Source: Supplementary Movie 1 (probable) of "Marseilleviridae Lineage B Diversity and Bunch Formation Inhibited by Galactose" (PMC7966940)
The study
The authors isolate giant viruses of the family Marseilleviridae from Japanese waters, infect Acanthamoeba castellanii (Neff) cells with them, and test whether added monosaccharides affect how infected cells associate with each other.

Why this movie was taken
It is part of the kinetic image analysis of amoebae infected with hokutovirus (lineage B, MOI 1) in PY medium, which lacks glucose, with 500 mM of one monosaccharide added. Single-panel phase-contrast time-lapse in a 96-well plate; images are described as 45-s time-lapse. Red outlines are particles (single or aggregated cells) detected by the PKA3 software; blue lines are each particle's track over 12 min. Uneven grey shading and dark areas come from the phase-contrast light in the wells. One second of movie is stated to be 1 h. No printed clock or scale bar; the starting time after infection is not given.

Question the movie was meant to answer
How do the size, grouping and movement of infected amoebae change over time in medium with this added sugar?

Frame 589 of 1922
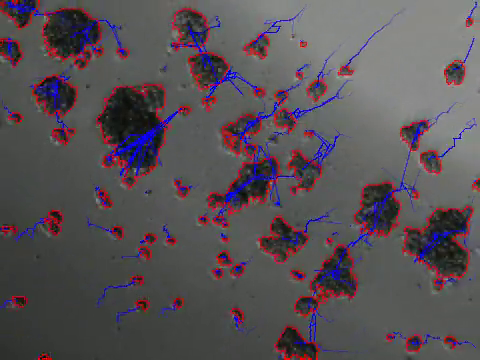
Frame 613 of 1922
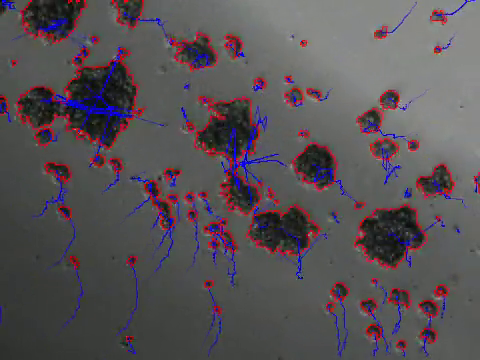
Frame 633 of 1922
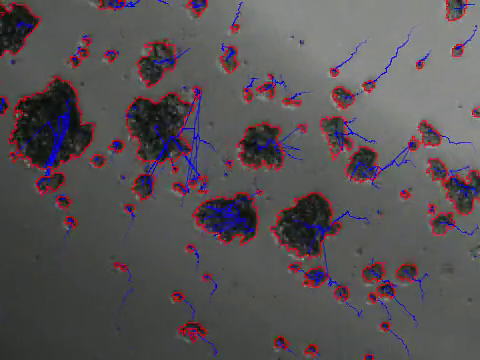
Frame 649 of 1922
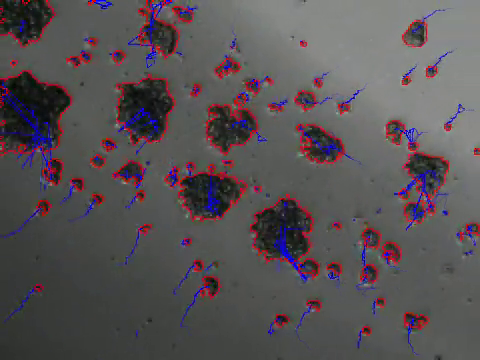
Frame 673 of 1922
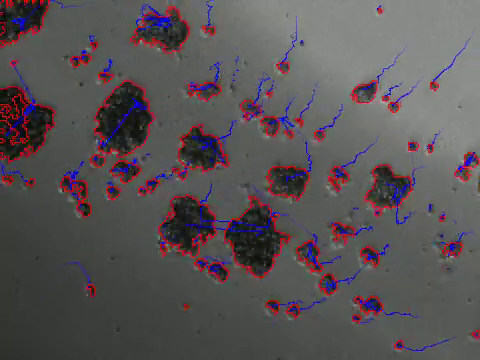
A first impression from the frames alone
Aggregation is organised along a line parallel to the well's shading edge. Frames: clumps and small groups repeatedly lie on a diagonal band at 604-777 and again at 1207-1317, while the bright upper-right region empties. During 604-659 cells below move up-right and cells above move down-left toward the band. The shading edge also sharpens and shifts between the early and middle movie. Inference: meniscus- or evaporation-linked convection, possibly with density gradients in concentrated sugar, may have a convergence line here; a well-floor slope could do the same. Aggregate size would then depend on where the camera sits and on fluid properties as well as adhesion.

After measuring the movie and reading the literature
Infected amoebae drift together into a line
In both available movies, virus-infected amoebae that have rounded up drift together toward a line and clump there, in a way that looks more like being carried by slow fluid movement than crawling toward each other, although no test of the fluid itself exists.

No beads, killed cells or uninfected movie exist here, so fluid flow was not tested; what can be seen is how cells move, in two movies.

Amoebae infected with hokutovirus clump into bunches. The first reader saw the clumps on a diagonal band parallel to a shading edge and suggested convection.

What is there. In the first hours spread amoebae crawl without clear convergence. From about hour 4 they round up and the field drifts inward. At hours 6-9, 230 of 269 off-line tracks moved toward the line, against 80 of 135 at hours 3-4; 230 of 312 followed the field predicted from other tracks, against 64 of 153. At hour 7 the two sides approach at 5.6 and 7.6 px per 3 min. Clumps form on the band and the bright corner empties.

What is wrong with the description. The line is not fixed. It jumps by hundreds of pixels and the mean drift reverses twice between hours 5 and 7, while the edge creeps one way. Galactose cells also converge (320 of 424 tracks), but on a near-vertical line that crosses the edge. Mannose bunches in Fig. 2a form a row across the well. Parallelism holds in one movie of two, for about three hours.

Why drift is favoured. A smooth shared field predicts motion and attraction to the nearest larger clump adds nothing. In glucose, cells far apart change velocity together (0.18 against a null limit of 0.009). Most mid-sized clumps keep pace with singles. Against this, clumps lagged in early galactose and ran ahead in late glucose, long-range co-fluctuation was nearly absent in galactose, and much of the motion is unexplained. I put passive drift at 65% and collective migration at 25%. The driver is inferred. Sugar seems unnecessary, from one no-sugar well.

What was known. The same group reported that hokutovirus-infected cells move in one direction before bunching, and proposed an unknown signal; kyotovirus-infected cells, which also round, did not (PMC6988830). That absence is the strongest point against pure drift. The source paper says bunches appear to move using non-rounded cells; its figures show arcs without comment. The two-sided convergence and its movement are what is left as new.

Consequence. Bunch size in one field depends partly on delivery of cells. Galactose had weaker net convergence at hour 7, yet at similar cell cover its clumps were much smaller, so galactose probably does reduce sticking. Beads and killed rounded cells in the same wells would decide.

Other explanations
1. Collective active migration to a signal from outside the field or between cells (about 25%). For: direction bias reported in hokutovirus but not kyotovirus or uninfected wells, preceding clump growth (PMC6988830); points (i), (ii), (v) above. Against: attraction to visible clumps adds nothing; glucose drift reverses within an hour, in step across the field. A synchronised cell response to a remote signal is not excluded.
2. Sloping or dished floor with cells rolling downhill (about 7%). Against: in glucose the line moves and the drift reverses. For: the galactose drift and line are steady (axis 84-90 deg), so a slope is not excluded there.
3. Stage drift, shading or software artefact (about 3%). Against: opposed motion within a frame, clumps visible in the raw image, shuffle p=0.002. Long straight blue lines within clumps are tracking jumps at mergers; direction fits used objects <300 px.
4. Static band is the field diagonal. Possible for the static band alone; the velocity axis does not follow the diagonal in galactose.

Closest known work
NEAREST: PMC6988830 (opened; results on movement bias and full discussion), same group, virus, host and software. Up to 48% of hokutovirus particles moved in one direction vs 31% in uninfected or kyotovirus wells, for about 10 h, before clump growth; read as assembly in response to an unknown signal. Left as new here: motion from two sides onto a line, the line's movement and reversal, and tests that favour a shared field over attraction to clumps. Collective drift itself is already known.
PMC7966940 (source, opened): arcs visible, not discussed.
PMC6336878 (passages opened): tupanvirus bunches, cells 'attracted to each other'; no flow in passages returned.
PMC6543897 (passages opened): first report of these bunches; no flow in passages returned.
PMC8552732 (passages opened): no drift in passages returned.
PMC9536018 (abstract only): particles gather in a ring in an evaporating drop by surface-tension flow; different system.
PMC8024881 (abstract only): uneven evaporation across 96-well plates; no cell drift in the part seen.

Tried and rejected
Band locked to the shading edge: rejected. Attraction to the nearest larger clump: adds nothing to the flow field. Concentrated sugar as a requirement: not supported by one no-sugar well. Debris registration for stage drift: uninformative before hour 8. Small-versus-large drift in 15-min means: mixed, reported as counter-evidence. Long-range co-fluctuation: strong in glucose, nearly absent in galactose; part of the glucose value comes from the mean drift changing within an hour. Clumps >600 px: too few tracks. Automatic edge fit jumped in two galactose windows; those were not used. Searches on convection in culture wells found little on point.

